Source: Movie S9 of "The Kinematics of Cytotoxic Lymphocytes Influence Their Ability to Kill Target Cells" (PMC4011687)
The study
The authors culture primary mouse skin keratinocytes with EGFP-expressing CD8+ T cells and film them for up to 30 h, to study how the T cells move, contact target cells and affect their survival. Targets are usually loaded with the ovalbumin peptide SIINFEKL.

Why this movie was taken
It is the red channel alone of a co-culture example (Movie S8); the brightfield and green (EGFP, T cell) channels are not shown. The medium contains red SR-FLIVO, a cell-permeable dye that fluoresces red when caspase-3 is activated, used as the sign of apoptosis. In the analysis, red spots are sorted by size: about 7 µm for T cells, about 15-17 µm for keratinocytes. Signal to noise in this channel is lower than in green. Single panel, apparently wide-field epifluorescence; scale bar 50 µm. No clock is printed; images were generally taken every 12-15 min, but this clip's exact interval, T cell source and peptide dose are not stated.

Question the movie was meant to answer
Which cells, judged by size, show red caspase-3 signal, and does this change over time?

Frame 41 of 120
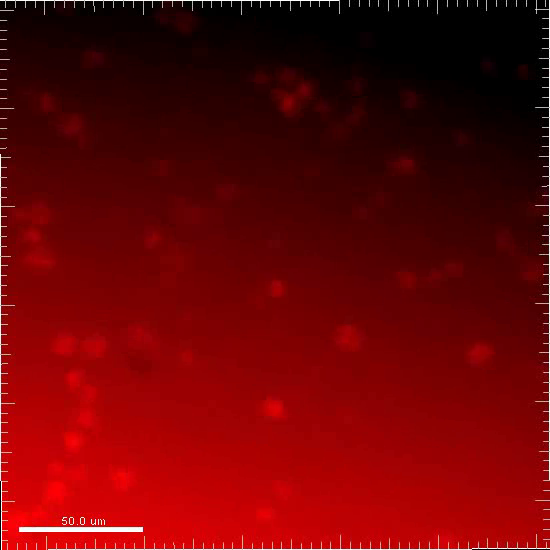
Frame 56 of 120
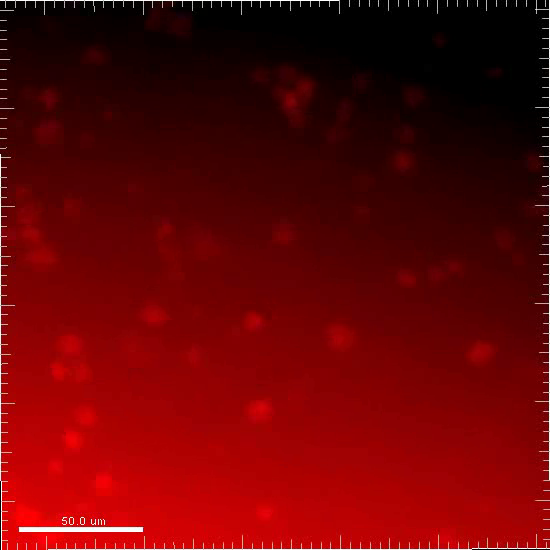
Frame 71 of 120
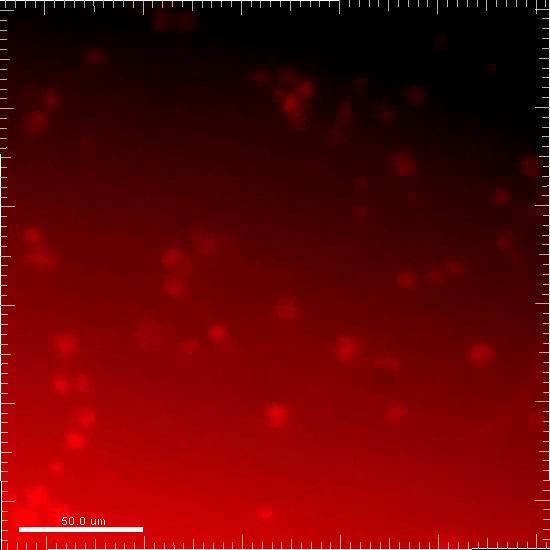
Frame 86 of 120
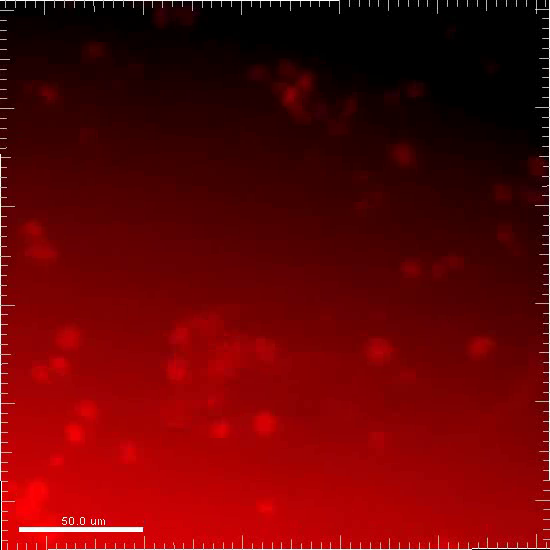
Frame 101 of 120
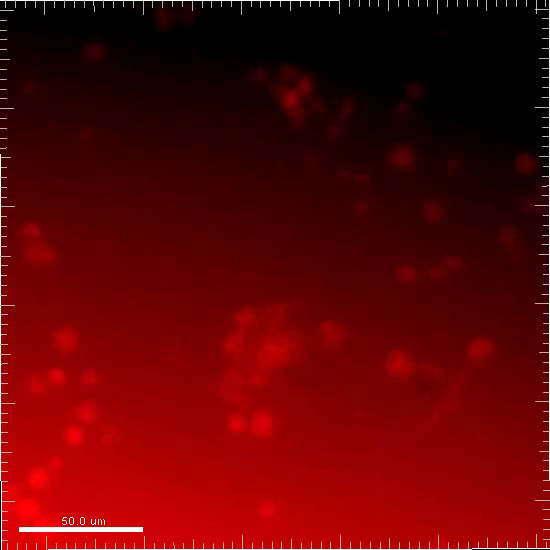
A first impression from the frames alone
Dead T cells leave wide, dim ghosts that fall into or near the keratinocyte size class. Where T cells collapsed at frames 39-40 and 53-54, soft faint patches about 12 µm wide persist for tens of frames. After frame 82 the group also carries a second soft lobe at its lower left, roughly 12-15 µm, besides the main patch. It lies where the third T cell's ghost had been and is probably that ghost carried along. There seem to be two kinds of corpse: compact bright bodies of 7-10 µm and wide dim ghosts. A 7 versus 15-17 µm size gate could then score a dead T cell as a keratinocyte. The patches are seen; the identity of the later lobe is inferred.

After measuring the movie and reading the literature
Dying T cells leave wide, faint red corpses
At two sites on the skin-cell colony, killer T cells lost their green protein between one frame and the next and left faint red remains about 10-13 µm wide, close to one size cutoff the paper used to separate dead T cells from dead skin cells, although the authors' own marked-up movie still scores them as small T-cell spots.

Two limits come first. Membrane rupture cannot be tested in these movies, and the only measurable T-cell death in Movie S7 left no red ghost. No miscounted cell was found.

What is seen: at 2 of 2 sites named by the reader, green fluorescence disappears in one frame (104 to 7 and 65 to 5 grey levels) and a flat granular body with faint red replaces the bright cell. The third T cell's ghost is the clear single case: median width 12.1 µm over 27 frames. The second measures 11.0 µm over 38 frames, but it lies on the colony, is heavily block-compressed at first, and may be two cells. Two compact bodies measured alongside are 8.4 and 6.7 µm and at least twice as bright; a third, at 9.6 µm, is intermediate, so two clean kinds of corpse are not shown. Synthetic discs of 7, 12 and 16 µm read 6.8, 11.2 and 15.4 µm.

The lower-left lobe after frame 82 can be followed back to the third T cell's ghost as one granular body. Its blob scale is 10-12 µm in 11 of 12 frames, against 14 µm or more for the keratinocyte patch, although half-area widths overlap slightly. The reader's refuting case is unlikely.

The best explanation, inferred, is a lytic or secondary-necrotic T-cell corpse. In confocal Movie S1, 2 of 2 detected events show the same abrupt loss followed by a granular corpse with red, but the scale there is unusable. Secondary necrosis after caspase-3 activation is known in other cells.

The size-gate warning is only partly right. Ghosts exceed 15 µm in 0 of 27 and about 1 of 38 frames. The authors' S10 places small red T-cell spheres near ghost 3 in 27 of 28 frames and near ghost 2 in 33 of 38, against 13% by chance. The exposed rules are the >12 µm keratinocyte gate and the <10 µm T-cell rule in Figure 8: ghost 3 is above 12 µm in 56% of frames, ghost 2 in 13%, and both above 10 µm in all. In S10 the visible discrepancy runs the other way: no purple keratinocyte sphere appears in 120 frames, and the keratinocyte patch carries small red spheres.

The nearest opened paper, PMC5814191, uses the same 12 and 10 µm rule. What is new is a small measured caution from two sites in one field.

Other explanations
1. The lobe is part of the rounded keratinocyte (the reader's refuting case). Against: followed as a separate body in frames 79-96 and marked separately in S10. For: half-area widths overlap slightly. About 6%.
2. Defocus of an ordinary 7-9 µm corpse. For: wide-field, uneven colony. Against: neighbours stay 6.7-8.4 µm and the ghost is wide in brightfield too. Not directly tested, as there is no z-stack. About 12% as main cause.
3. Optical relief in bright dye-filled medium. Live T cells show paired bright and dark crescents in red, so red alone does not prove caspase activity. Against: ghost 3 is a net positive patch after frame 58. About 10%.
4. Compression blocks. Against: excess 7 or more SD over tens of frames; discs read at the right size. For: strong blocks in ghost 2 at frames 40-48. About 5% as main cause.
5. Ghost 2 is two T cells, or colony material. For: two green spheres at frame 39 and its position on the colony. Two cells about 40%; colony material about 20%.

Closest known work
Nearest opened paper: PMC5814191 (opened), same group and assay type, rule >12 µm for keratinocytes and <10 µm for T cells. Same gates; no corpse-width check in the passages read. New here: width measurements of two T-cell remains that sit on or between those cutoffs.
PMC4011687 (source, opened): same cells, gates and manual correction; notes that a large red spot could be a fibroblast, not a dead T cell.
PMC5520949 (opened): gates 20 µm and 7 µm in Methods and >12 µm in a legend; no corpse-width check in the passages read.
PMC5216131 (opened): caspase-3-driven secondary necrosis with swelling and membrane damage in macrophages and 293T cells; same kind of death, different cells, no size gate.
PMC6294780, PMC12697764, PMC10563152, PMC4820656, PMC8771540: not opened, search openings only.

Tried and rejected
Single Gaussian widths were pulled by neighbours (8.5-15.3 µm) and replaced by blob scale and half-area with synthetic discs. The earlier count of S10 spheres on 23 sampled frames was replaced by every frame for both ghosts, which brought out misses: 1 of 28 and 5 of 38. First purple detectors found only track lines or missed one painted colour. Automatic EGFP-loss search failed in S2. Literature searches found no paper naming this size-gate error in the titles and openings returned.

